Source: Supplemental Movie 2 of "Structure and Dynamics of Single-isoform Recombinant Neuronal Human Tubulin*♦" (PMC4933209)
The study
The authors purify human tubulin of a single isoform (α1A/βIII) made in insect cells, determine the structure of its microtubules by cryo-EM, and measure their behaviour in vitro against that of tubulin purified from mammalian brain, a mixture of isoforms and post-translational modifications.

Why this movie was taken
It is the brain tubulin sample of that comparison. There are no cells. Short microtubule seeds stabilised with GMPCPP (marked blue) are fixed to the glass of a flow chamber through neutravidin, with 9 µM brain tubulin and 1 mM GTP in solution at 30 °C. The microtubules carry no fluorescent label and appear grey by darkfield microscopy. Single panel, one frame every 5 s, printed clock from 00:00 to 29:55 (min:s). Scale bar 5 µm.

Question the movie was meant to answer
How do microtubules made of brain tubulin behave over time at the two ends of the seeds?

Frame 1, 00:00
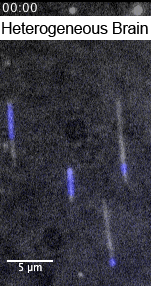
Tubulin dimers here exchange between solution and the two ends of each microtubule. αβ-dimers add head to tail, so every seed has a fast plus end, exposing β-tubulin, and a slower minus end. Dimers join carrying GTP and hydrolyse it after incorporation. From other work, a GTP-rich cap keeps the end growing; losing it causes catastrophe, rapid shrinkage of the GDP lattice, sometimes reversed by rescue. The GMPCPP seeds hydrolyse their nucleotide very slowly, so they should survive each collapse and template regrowth. With no cells, motors or other added regulators, the dynamics should come from the tubulin itself, here a mixture of brain isoforms and modifications, to be compared with pure α1A/βIII.

Assembly is already under way at 00:00. Two short seeds carry unlabelled extensions of roughly 6–7 µm, one of them with a stub of nearly 1 µm at its opposite end; that stub may be slow new polymer or a part of the seed that its label does not show. A longer seed bears nearly 3 µm at one end, and the central seed shows little more than a trace. The long extensions are probably plus ends, but length alone cannot settle polarity, since a plus end may have just collapsed. Nor can one frame tell growing ends from shrinking ones.

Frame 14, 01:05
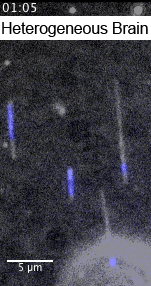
Both long extensions are gaining tubulin at their free tips faster than they lose it, so the two microtubules are in their growth phase, probably with GTP caps intact. One lengthens from about 7 to 9 µm, a net gain of roughly 2 µm/min, or some 50–60 dimers per second if it has 13–14 protofilaments. The other gains only about 1 µm, so individual ends differ even in the same solution. Sustained growth strengthens the case that these are plus ends; the short stub opposite the faster one hardly changes, as expected of a slower minus end.

The longer seed's extension drops from about 2.6 to 1.7 µm within the first 5 s, stays at that length until about 00:55, then begins to lengthen and reaches about 2 µm. A single fast step followed by a steady tip fits a real loss of subunits that stopped before reaching the marked seed, rather than a tip wandering in and out of focus. All the extensions vanish together near 00:30 and return at full length, a loss of focus rather than catastrophe.

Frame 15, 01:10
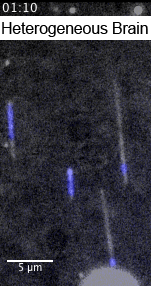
No microtubule visibly changed state in these 5 s. Both long extensions keep their length, about 9 µm on one and 7–7.5 µm on the other, which fits continued slow growth: at the 2 µm/min seen earlier, a tip would add less than 0.2 µm, too little to resolve on these faint ends. A catastrophe would probably have shown, because in other work with purified brain tubulin the GDP lattice shrinks at ten or more µm/min, a loss of about 1 µm or more in this time. So their GTP caps have probably held.

A bright particle drifting off the lower seed uncovers the base of its microtubule, whose polymer runs unbroken to the seed; none of that length is new growth. The short stub opposite the longest extension stays near 1 µm, the longer seed's extension holds at about 2 µm, and the central seed still carries almost no polymer.

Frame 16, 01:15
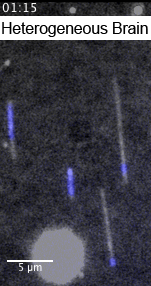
None of the microtubules visibly switched between growth and shrinkage in these 5 s, so the GTP caps on the two long ones have probably held again. Their extensions stay near 9 and 7.4 µm. At the earlier average rate, growth since 01:05 would total only about 0.3 µm, so slow growth and a short pause cannot be told apart here. The short stub remains near 1 µm and the longer seed's extension near 2 µm.

The central seed still bears only a trace of polymer, although it sits in the same tubulin solution. In other work, starting a new extension on a blunt GMPCPP end is harder than elongating an existing one, because early assemblies often fall apart; that may explain its lag, though a collapse before the movie began would look the same.

The large particle drifts several micrometres without displacing the seeds, consistent with their firm attachment to the glass.

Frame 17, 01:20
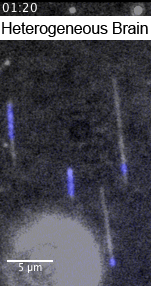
No microtubule clearly changed state in these 5 s. The two long extensions remain at about 9 and 7.5 µm, so neither has begun a sustained collapse and their GTP caps have probably held. Any new growth there is still within the uncertainty of the faint tips, and the short stub stays near 1 µm.

The longer seed's extension can now be followed to about 2.5 µm, against 2 µm before. Over these 5 s alone that would be an implausible 6 µm/min, but the tip has been creeping outward from 1.7 µm since about 00:55, which averages just under 2 µm/min. This end is therefore probably in slow growth like its neighbours, with the single step exaggerated by how much of the thin tip is in focus. Its steady recovery supports reading the early drop as a real loss of subunits followed by renewed assembly.

The central seed still carries only a trace of polymer, so its lag in starting an extension continues.

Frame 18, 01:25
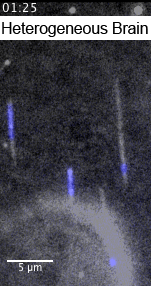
Neither long microtubule has entered catastrophe. The upper one still carries about 9 µm of polymer, with its 1 µm stub opposite. The lower one is now mostly hidden by scatter from the large particle, but its far tip still shows where it was at 01:20. Since depolymerisation removes tubulin from the free end, that fixed tip argues against collapse, and the hidden middle is not lost polymer. Its GTP cap has probably held.

The upper microtubule's far end moves sideways by roughly 0.2 µm while its seed stays put. This fits a stiff, unattached polymer bending or pivoting about an anchored seed, driven by thermal motion or by flow.

The longer seed's extension is now about 2.6 µm, consistent with the slow growth it has shown since about 00:55. Glare now covers the central seed's lower end, so new assembly there cannot be judged.

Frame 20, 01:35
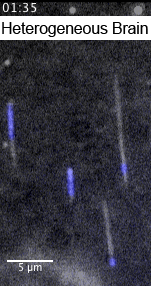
The lower microtubule has probably undergone catastrophe, the first convincing one of a long extension in this movie. Its tip was still in place at 01:30, then lay about 1.2 µm closer to the seed at 01:35, leaving roughly 6.2 µm of polymer. That is at least 14 µm/min, since shrinkage may have begun partway through the interval, several times faster than any growth measured here and in keeping with GDP lattice: about 20 µm/min for untreated tubulin grown from GMPCPP seeds [PMC6022761]. If it has 13 protofilaments, at least 400 dimers per second left the end. Its GTP cap was probably lost, letting protofilaments peel outward, though neither cap nor peeling is resolved. The large particle's glare has cleared from this microtubule, so it is not hiding the missing end. A tip swinging out of focus remains possible; continued shortening would exclude it.

The upper microtubule instead reaches about 9.5 µm, compatible with its earlier 2 µm/min growth. Opposite behaviour in the same solution fits catastrophe as a chance event at each end. The longer seed's extension creeps on to about 2.8 µm; the short stub and the central seed's trace show no clear change.

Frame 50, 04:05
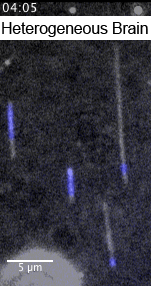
The lower microtubule has been through catastrophe and rescue. Its extension fell on to about 3.7 µm at 01:40 and 3.2 µm by 01:45, some 2.4 µm in one 5 s interval, confirming that the drop at 01:35 was depolymerisation. It was lengthening again by about 01:50 and then regrew steadily to about 6.2 µm at 1.3 µm/min. Collapse turned into growth with almost no pause and some 3 µm above the marked seed, as expected of a rescue partway along the GDP lattice. With no rescue factors added, the cause may be GTP-tubulin left in or repaired into the lattice, or chance recapping; none is resolved.

The upper microtubule never collapsed, growing from 9.5 to about 13 µm at 1.2–1.4 µm/min, so its cap has probably been renewed throughout.

The longer seed's extension repeats a small cycle. It grows to about 3.2 µm by 01:50, drops at 02:05, grows again to 2.7 µm and drops at 03:40. Both times it falls back to 1.7 µm, the length left by its loss at the start. Three stops at one place suggest a stable stretch there, perhaps seed lattice its label does not show, from which assembly restarts. The stub and central seed barely change.

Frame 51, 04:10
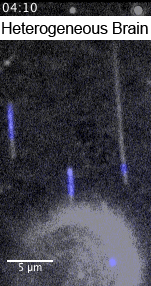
Neither long microtubule has visibly left its growth phase. The lower one now lies behind scatter from the large particle, but a small projection at the rim of that glare sits where its tip was at 04:05, about 6.3 µm from the seed. Its earlier catastrophe took up to 2.4 µm in 5 s; the same now would have drawn the tip back well inside the glare, so the cap re-formed after rescue has probably held. The projection is faint, so this needs checking once the particle moves away.

The upper microtubule can be followed for about 13 µm, up to the edge of the label. Its true end may already lie beyond, making this a minimum length; further growth will be hidden at first, though a long enough collapse would still show. Its far part shifts sideways slightly, as expected of an unattached polymer pivoting about a fixed seed.

The short stub remains near 1 µm, the longer seed's extension near 2 µm, and the central seed still has only a trace.

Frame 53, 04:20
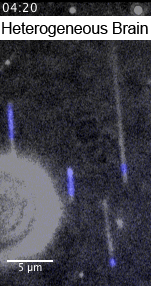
The lower microtubule has kept its rescued polymer and is probably still growing behind a GTP cap. With the large particle's glare gone from it, the extension runs unbroken from the seed for about 6.4 µm, ending where the faint projection stood at 04:10, so that projection was indeed its tip. At the rate of its earlier collapse, 10 s would have removed several micrometres. At its 1.3 µm/min regrowth rate it would have added only 0.2 µm, so slow growth and a pause look alike here.

The upper microtubule still spans about 13 µm, but its farthest part has dimmed near the label's edge. A free end tilting out of focus could cause this, as could loss of a few hundred nanometres; only sustained retreat would indicate catastrophe.

The stub stays near 1 µm and the central seed's trace is unchanged. The longer seed's extension was still about 2 µm at 04:15; glare now hides its tip, so its present state cannot be judged.

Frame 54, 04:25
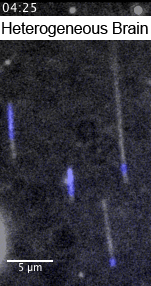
None of the microtubules changed state in these 5 s. The longer seed's extension, hidden by glare at 04:20, ends a little under 2 µm from the seed as it did at 04:15, so it has lost nothing visible while out of view. It has sat at this length, about 1.7 µm, since its last small collapse at 03:40. This is where its earlier losses also ended, so the end is probably waiting to start new growth from a stable base rather than balancing subunit gain against loss.

The upper microtubule can again be followed faintly to the label's edge, about 13 µm from its seed. This favours a tilting free end over subunit loss as the cause of the dimming at 04:20, and its cap has probably held. The lower microtubule remains near 6.3 µm; its tip swings sideways by about 0.1 µm without measurable shortening.

The stub stays near 1 µm. The central seed keeps only its trace, and the spot now beside it is probably a passing particle, since it lies against the seed's flank, where dimers do not add.

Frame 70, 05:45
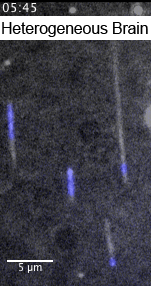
The lower microtubule has passed through a second catastrophe. Its extension holds about 6.3 µm to 04:35, then falls to 2.5 µm by 04:50, about 15 µm/min, probably GDP lattice unravelling after cap loss. It stays near 2.4–2.6 µm for roughly 15 s, then grows at about 2 µm/min to 4 µm. The collapse took all polymer added since the first rescue and nearly 1 µm of older lattice, so whatever stopped the first collapse, perhaps a GTP island, did not stop this one. The pause before regrowth, unlike the immediate turn at the first rescue, leaves it open whether this was a rescue or a stop at stable lattice beyond the marked seed.

The longer seed's extension grows from its 1.7 µm base to about 2.7 µm by 05:35, roughly 1 µm/min, then adds little. The upper microtubule still reaches the label's edge, so it has had no long collapse, though shorter losses beyond could be hidden. The stub and the central seed's trace are unchanged.

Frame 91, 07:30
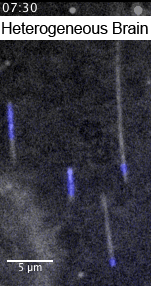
The lower microtubule has stayed in growth, lengthening from about 4 to 6.7 µm, past its length before the second catastrophe. Its newly assembled lattice therefore probably has a continuously renewed GTP cap. The growth is uneven: about 2 µm/min until 06:40, then only some 0.2–0.3 µm from 06:50 to 07:30. With the same tubulin in solution, this slowing is probably a change at the tip itself, such as lagging protofilaments or a shrinking cap; the tip stays sharp enough to make loss of focus unlikely. In other work, slowed growth can precede catastrophe.

The longer seed's extension drops at 06:00 from 2.7 to 1.8 µm in a single 5 s step, again to its usual base, then recovers to roughly 2.5 µm. Its opposite end briefly shows about 0.5 µm of added polymer, gone by about 07:05.

The upper microtubule has kept growing out of sight: from about 06:00 its far part shows again beyond the label, so it is at least 16 µm long, and by 07:00 it reaches the edge of the image at about 17.5 µm. That matches continued growth at about 1.5 µm/min from the label's edge. The stub and the central seed's trace show no sustained change.

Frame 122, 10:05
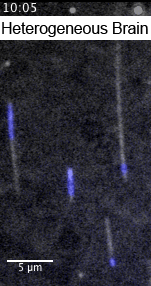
The lower microtubule has gone through a third catastrophe. Its extension holds about 6.7 µm to 07:40, then falls to 2.4 µm by 07:55, about 18 µm/min, so the slowing before 07:30 may have reflected a weakening GTP cap. It waits at 2.2–2.4 µm for about 30 s, then regrows to 4.5 µm at 1 µm/min. The second collapse stopped within about 0.2 µm of the same place, so this is probably a stable base, such as seed lattice its label does not show, rather than chance rescue in GDP lattice. The wait also fits: in other work regrowth took a median 27 s from GMPCPP seeds but 6 s from GMPCPP-containing islands [PMC3260198].

The longer seed's extension holds near 2.9 µm until 08:55, then enters sustained growth to about 5.6 µm at 2 µm/min. That matches the long extensions, so this is probably a plus end that had been held back by repeated short losses.

The upper microtubule still extends past the label to the edge of the image, at least 17 µm, with no visible collapse. Its stub and the central seed's trace show no sustained change.

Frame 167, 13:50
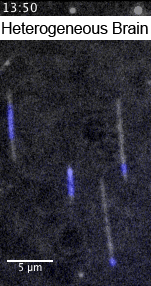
The upper microtubule has finally gone through catastrophe, after about ten minutes without one. It still reaches beyond the label, some 17 µm, at 10:20, then its extension falls to 11.5 µm by 10:35 and about 2.7 µm by 11:15, at roughly 20 µm/min, probably GDP lattice unravelling after cap loss. It regrows from there after a pause of some 10–25 s, to 7 µm at about 1.7 µm/min. The collapse stopped short of the marked seed, either by rescue or at stable lattice like that inferred on the other two.

The longer seed's extension grows to about 8–9 µm by 12:35, then between 12:40 and 13:05 loses all but 1.7 µm, more than 20 µm/min at its fastest. That is exactly the base its small losses ended on, now reached from far away, which chance rescue would hardly reproduce. Its opposite end has meanwhile assembled about 1 µm of new polymer, a slow gain expected of a minus end, strengthening the plus-end assignment for the long side.

The lower microtubule grows throughout to 8.7 µm, past the lengths of its earlier catastrophes, so no fixed length triggers collapse. The upper stub and central trace show no clear change.

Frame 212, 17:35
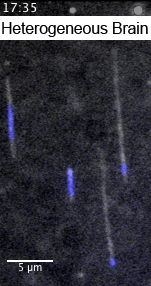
Both long microtubules stay in growth, so their GTP caps have probably been renewed throughout. The upper extension lengthens from about 7 to 12.4 µm at a nearly constant 1.4–1.5 µm/min. The lower one goes from 8.7 to about 12 µm, averaging 0.9 µm/min and adding little after 17:00. That could be slower assembly or its faint tip leaving focus. It has now gone more than nine minutes without a visible collapse, having had three in the first eight, as expected if catastrophe is a chance event.

The longer seed behaves differently. Its presumed plus end, apart from a few tenths of a micrometre gained and lost before 14:45, stays at 1.7 µm, its usual base, more than four minutes after collapse, while the opposite extension creeps from about 1.3 to 2.7 µm at 0.4 µm/min, a minus-end-like rate. The waiting end is bathed in the same tubulin, so elongation is not what it lacks; probably it fails to start a new extension from the stable base, a chance delay or a locally poor template. The shorter extension is now the presumed plus end, so length is a poor guide to polarity.

The upper stub and central trace show no sustained change.

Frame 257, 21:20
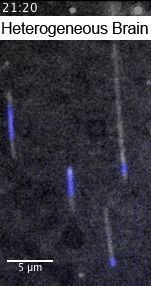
The lower microtubule goes through its fourth catastrophe. Its extension still spans more than 12 µm at 18:30, then falls to 2.3 µm by 18:55, at 20 µm/min or more, probably GDP lattice unravelling. It waits about 15 s and regrows to 5.3 µm at 1.3 µm/min. The stop lies within 0.2 µm of its second and third, so this is almost certainly a stable base from which a new extension starts, not rescue by chance.

The longer seed loses polymer from both ends within the same 5 s at 20:00: the presumed minus end drops from about 3.2 to 1.4 µm, so this slower end undergoes catastrophe too, and the presumed plus end, which had grown slowly from about 18:00, falls from 3.3 µm to its 1.7 µm base. The coincidence may be chance.

The central seed finally builds about 1.8 µm at one end, mostly after 20:20, so it was competent to template assembly all along.

The upper microtubule shows no long collapse; its faint end dims intermittently, probably leaving focus, but from about 20:40 it shows beyond the label again, at least 16 µm long and reaching the image's edge by about 21:15.

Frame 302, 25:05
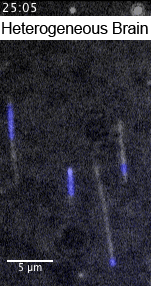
The upper microtubule goes through its second catastrophe. It is still visible beyond the label at 23:00 and spans to the label's edge at 23:10, then falls to 11.8 µm at 23:15 and 2.9 µm by 23:35, about 25 µm/min, probably GDP lattice unravelling after cap loss. After some 20–25 s it regrows to about 4.6 µm. Its first collapse stopped within about 0.1 µm of the same length, so stable lattice close to the seed is now likely here too.

The lower microtubule grows steadily from 5.3 to about 10 µm at 1.3 µm/min, so its cap has probably been renewed throughout.

The longer seed's presumed plus end makes another small gain, to 2.7 µm, and falls back to its 1.7 µm base at 23:05. It waits there until about 24:00, then lengthens to nearly 4.7 µm at 2.3 µm/min, so its long failure to keep an extension was reversible, and this pace supports the polarity assignment. The opposite extension, regrown to about 1.5 µm, is lost in one 5 s step at 25:05, an abrupt shrinkage while the plus end keeps growing.

The central seed loses its 1.8 µm by 22:00 and keeps only a trace, so early polymer can collapse back to the seed. The upper stub is unchanged.

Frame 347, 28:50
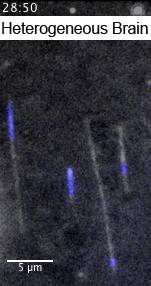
The upper microtubule goes through its third catastrophe. Its extension grows from about 4.6 to 7 µm by 27:00, then falls to 2.6 µm between 27:10 and 27:25, at least 16 µm/min, probably GDP lattice unravelling after cap loss. It waits about 25 s and regrows to about 4 µm by 28:50, fast at first and then at only 0.7–0.8 µm/min. All three of its collapses ended at 2.5–2.7 µm, so a stable base there, from which assembly restarts, is much more plausible than repeated chance rescue, though its cause is unseen. Its opposite stub, long below 1 µm, starts to lengthen and reaches about 1.4 µm, a slow gain expected of a minus end.

The other two long ends stay in growth, so their GTP caps have probably been renewed throughout. The lower extension goes from 10 to about 15 µm, its longest yet, and the longer seed's presumed plus end from 4.7 to about 10 µm, averaging 1.1–1.4 µm/min. That shared pace further supports the polarity assignment.

The longer seed's opposite end and the central seed keep only traces.

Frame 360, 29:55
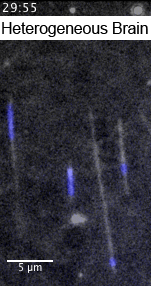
All three long microtubules end the movie probably still growing behind GTP caps. The upper one's regrown polymer goes from about 4.1 to 4.7 µm, and the lower one reaches about 16 µm, its longest yet, although its far end dims and returns on the way.

The longer seed's presumed plus end lengthens from 10 to about 11 µm by 29:45. At 29:55 it is distinct for only 5–6 µm, with a faint haze farther along its path. Losing that much in 10 s would require about 30 µm/min, as fast as any collapse measured here, but the haze still marks the path to near the old tip, and the same stretch faded around 29:10–29:20 and then reappeared, so the tip has more likely left focus.

The upper stub reaches about 1.8 µm, and the lower seed's opposite end, bare until late in the movie, now carries roughly 0.5 µm; the other two ends keep only traces.

Over 30 minutes, brain tubulin has shown long growth, mostly at 1–2 µm/min, and fast catastrophes at presumed plus ends, usually back to a fixed length near the seed before a new start, with one clear rescue partway, and shorter, slower polymer at presumed minus ends.

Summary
Tubulin dimers exchange at both ends of anchored GMPCPP seeds: GTP-tubulin adds at a tip, and after hydrolysis a cap, inferred rather than seen here, probably restrains the GDP lattice behind it. Growth is already under way at 00:00. The presumed plus ends mostly grow at 1–2 µm/min and collapse at about 15–26 µm/min, close to rates for brain-type tubulin in other work [PMC6022761].

The lower microtubule undergoes four catastrophes (from about 01:30, 04:35, 07:40 and 18:30), then reaches about 16 µm at 29:55. The upper one grows past the label to at least 17 µm, twice, and collapses three times (from about 10:20, 23:10 and 27:10). The longer seed's main extension loses about 7 µm from 12:40 to 13:05, keeps no lasting extension for about eleven minutes, then resumes growth after 24:00; it also shows at least six smaller collapses. Opposite ends carry at most about 3 µm. The central seed stays nearly bare apart from a 1.8 µm extension built from about 20:20 and lost at 22:00.

The seeds' own scatter persists throughout, as expected of slowly hydrolysed GMPCPP lattice.

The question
Largely answered in kind, not in frequency. Both ends of brain-tubulin microtubules can assemble, but unequally. One end alternates between long, slow growth and abrupt shrinkage to a nearly fixed length close to the seed, where after a wait it starts again; only the lower microtubule's first collapse, stopped about 0.8 µm farther out at 01:45 and reversed almost at once, is a convincing rescue. The other end is shorter, slower and mostly quiet, though the longer seed's presumed minus end grew to about 3.2 µm, lost most of it at 20:00 and collapsed again at 25:05. The frames at 00:00, 04:25, 13:50 and 29:55 show growth, loss and regrowth on the same seeds.

Polarity is unmarked, so plus and minus assignments rest on growth rate. Four seeds, faint tips leaving focus, a large particle's glare (01:25) and one end passing behind the label (04:25) prevent reliable frequencies. In the authors' α1A/βIII movie extensions also collapse abruptly, and those inspected return to about the marked seed ends; a rate comparison needs matched measurement.

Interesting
1. Seven of the eight large collapses stop at a fixed place on each microtubule: 2.2–2.4 µm past the marked seed on the lower, 2.5–2.7 µm on the upper and 1.7 µm on the longer seed, where all its small collapses end too. Pauses are often 15–30 s, like regrowth from GMPCPP seeds (median 27 s) rather than from islands (6 s) [PMC3260198]. I am confident of the fixed stops and fairly confident of a stable base, perhaps seed lattice without enough label to show, or polymer carrying leftover GMPCPP. The seed label is one still image, so it cannot tell these apart. Wash out free tubulin and see what remains, using fully labelled, freshly desalted seeds.

2. The longer seed's presumed plus end keeps no extension from 13:05 to 24:00, though the other two restart within about half a minute. The wait is certain; a rare chance delay or a poor template at this end are both possible. Record many restarts per seed and ask whether long waits cluster on particular ends.

3. The central seed rarely keeps an extension although it can template one. Early polymer may be unstable, or its ends damaged or hindered by the glass. The lag is clear, its cause uncertain. Titrate tubulin over many polarity-marked seeds and vary attachment.

